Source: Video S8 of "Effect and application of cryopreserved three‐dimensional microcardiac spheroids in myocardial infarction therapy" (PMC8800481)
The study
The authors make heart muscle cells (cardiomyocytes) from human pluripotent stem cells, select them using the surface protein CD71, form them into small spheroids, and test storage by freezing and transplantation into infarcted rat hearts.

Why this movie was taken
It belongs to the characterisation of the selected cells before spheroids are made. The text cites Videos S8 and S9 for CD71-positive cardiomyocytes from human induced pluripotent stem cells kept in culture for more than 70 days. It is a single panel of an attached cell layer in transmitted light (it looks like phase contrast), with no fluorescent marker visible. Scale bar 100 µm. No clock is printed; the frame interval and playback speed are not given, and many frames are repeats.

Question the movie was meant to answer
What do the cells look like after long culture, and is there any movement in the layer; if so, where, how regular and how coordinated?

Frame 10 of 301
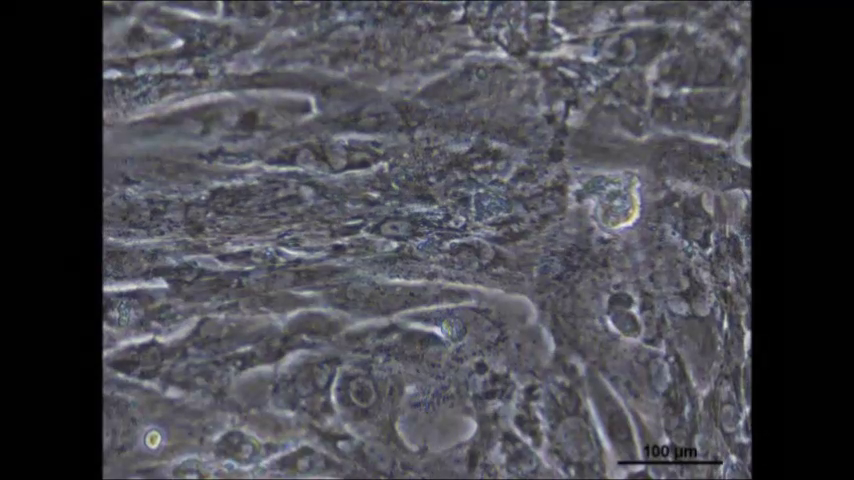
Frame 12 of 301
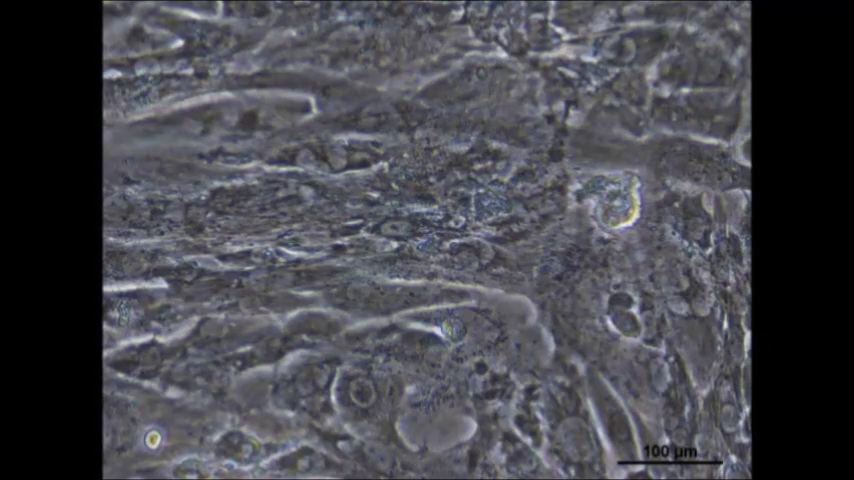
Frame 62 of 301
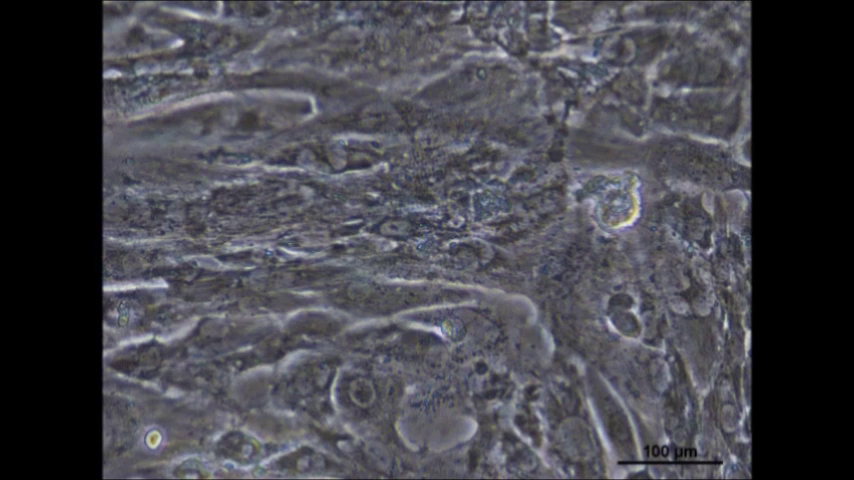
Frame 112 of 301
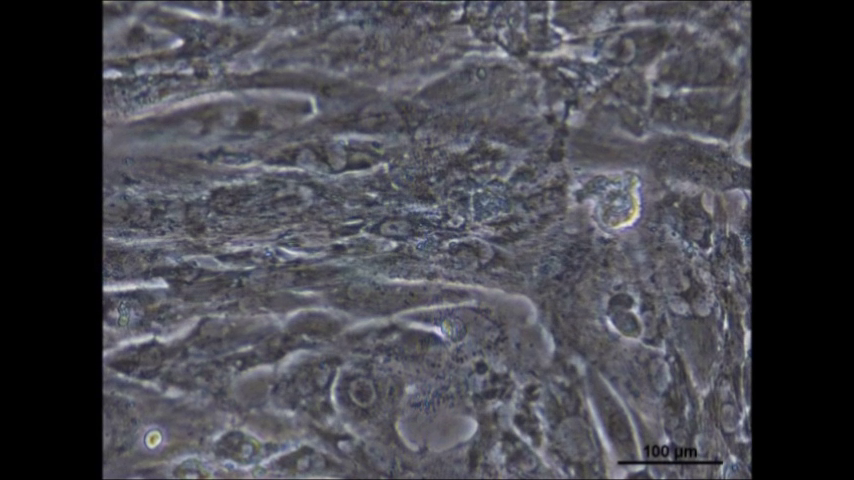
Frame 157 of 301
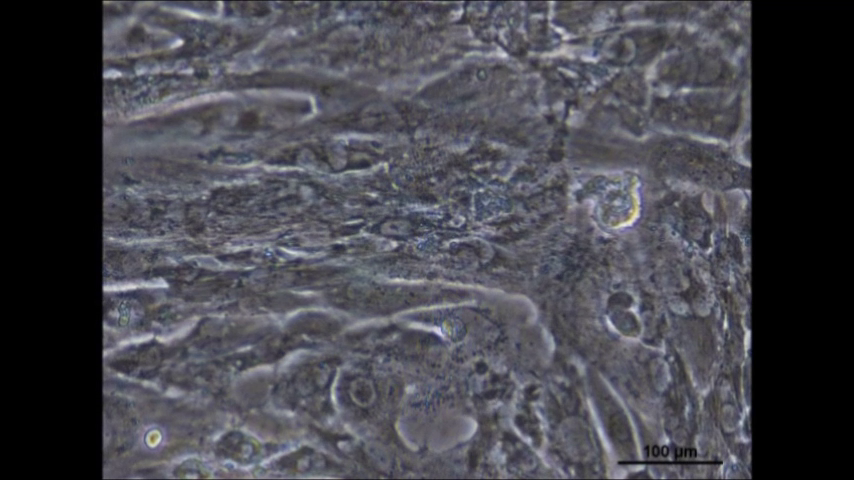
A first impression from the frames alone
One cell answers about every second beat, with slips, while the band beside it never alternates. The notes record strong compaction of this cell near frames 10, 31, 53, 72, 93, 112, 134, 157, 188, 208, 261 and 280, weak twitches near 178 and 228, and only a slight tug on the other beats. The band beats about every 10.4 frames throughout. Most strong twitches are two band beats apart, with gaps of three (157 to 188, with a weak response between; and 228 to 261). Two-to-one conduction at a weak junction, slow recovery of the cell's excitability or calcium release, and an entrained local pacemaker are all known ways to get this, but motion alone cannot separate them. If real, it is single-cell partial block inside a layer that otherwise looks well coordinated.

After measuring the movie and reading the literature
Heart cell contracts strongly on alternate beats
In one film of a steadily beating layer of lab-grown heart muscle, one broad cell-sized patch contracts strongly only on about every second beat, and different parts of that patch take the skipped beats, so a simple on-off block of one cell is probably not the whole story.

The tests that would settle the cause, calcium, voltage, a membrane marker and pacing, cannot be run on this film. What follows concerns one patch in one movie over 28 beats.

The main observation is real. The layer beats every 10.42 frames. The broad granular area beside the paired vacuole-like bodies adds a second rhythm near 21 frames that is almost absent elsewhere. Of 425 grid points with significant beat-to-beat alternation, 421 lie in this patch. In beats 0-15, each even beat was stronger than the odd beat after it, 8 of 8, and then a three-beat gap shifted the pattern. Repeated frames and sampling do not explain this.

Two details were wrong. The second claimed gap skips a strong contraction at 249-253. The weak beats are also not merely a slight tug: in 9 of 12 tested, some part of the patch converged more than in any of 69 control windows. The other 3 did not, and the margin was small in 3 of the 9.

Different parts share the beats unevenly. An upper-left focus and the centre moved oppositely in 4 of 6 clear beats among 0-7, together in 6 of 6 among 8-15, and oppositely in 7 of 8 among 16-27. This varying relation favours local alternans, parts of a cell recovering on different beats, or two joined cells blocked separately, over one cell switching on and off. It is not a clean change from in-phase to opposite, as I first wrote.

Several measurements count against local alternans. Centre and lower motion predict 46-66% of the upper focus's variation with negative signs, as passive stretch would. The pattern after the slip is nearly the inverse of the earliest one (correlation -0.74), which a one-beat slip of one two-part mode could give. Patch sharpness follows compaction, so height change may contribute. The loci were chosen after seeing the maps, and no border between cells can be resolved. In favour, the upper focus is strong on centre-silent beats 18, 20, 22 and 24 but not on centre-silent beats 9, 11, 13 and 15.

The source text and Figure 1 report maturity, not this motion; the Figure S2 image could not be opened. The nearest opened paper found drug-induced alternans in human iPSC heart cells, down to single cells, and a model predicts opposite phases within one cell. No other opened movie could test it.

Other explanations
1. Two or more overlapping cells, each blocked 2:1, with slips at different times (about 25%). For: loci are tens of um apart; the phase relation changes (opposite, same, opposite). Against: no border seen between them, which is weak evidence in phase contrast.
2. Simple 2:1 block of one cell plus passive stretch (about 23%). For: 8 of 8 even beats stronger in beats 0-15; R2 0.46-0.66 of upper-focus motion from its neighbours, negative signs; inverted map after the slip. Against: the upper focus is strong on centre-silent beats 18, 20, 22, 24 but near zero or stretched on centre-silent beats 9, 11, 13, 15; both parts converge strongly on beat 14.
3. Entrained local pacemaker or calcium waves (about 8%). For: broad half-rate peak, changing foci. Against: events stay on layer beats.
4. Artefact of frame repeats, focus or compression (about 2%). Against: no alternation elsewhere in the same images, sampling phase unrelated, granules visibly move. For: patch sharpness and brightness follow compaction (r=0.84, 0.73; control-area sharpness 0.14), so a local height change during contraction cannot be excluded.

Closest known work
PMC11666346 (opened, selected passages), nearest: isoproterenol in air induces alternating contraction in human iPSC heart cell sheets, also when beating spontaneously; calcium fluorescence alternates within single cells. Same: human iPSC cells, alternation, single-cell level. Differs: drug-induced, sheet-wide; no opposite phases inside a cell in the passages read.
PMC3877395 (opened, selected passages): model of regions within a driven cell holding opposite calcium-alternans phases, with drifting nodes. Differs: simulation, fast pacing.
PMC9855423 (listing only): pacing-induced calcium alternans in rabbit atrial cells. PMC13574337 (listing only): stochastic sarcomere heterogeneity in iPSC heart cells. PMC3984432 (listing only): video motion analysis of single iPSC heart cells.
Left as new: alternation confined to one patch of an otherwise regular layer, with differing parts on alternate beats, seen in unlabelled film. The search was small and matched titles and abstracts only.

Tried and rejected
My first draft claimed one transition from in-phase to opposite-phase and an upper focus that stayed on even beats: withdrawn, beats 0-7 are already opposite in 4 of 6 clear beats. Frame repeats and sampling as cause: rejected. Pure passive tug on every weak beat: unlikely in 9 of 12, not excluded in 3. Gap 228->261: rejected. One fixed alternation map throughout: rejected. First S9/S5 spectra: spoiled by opening fades; S9 redone, S5 not. Opening the Figure S2 image: failed.

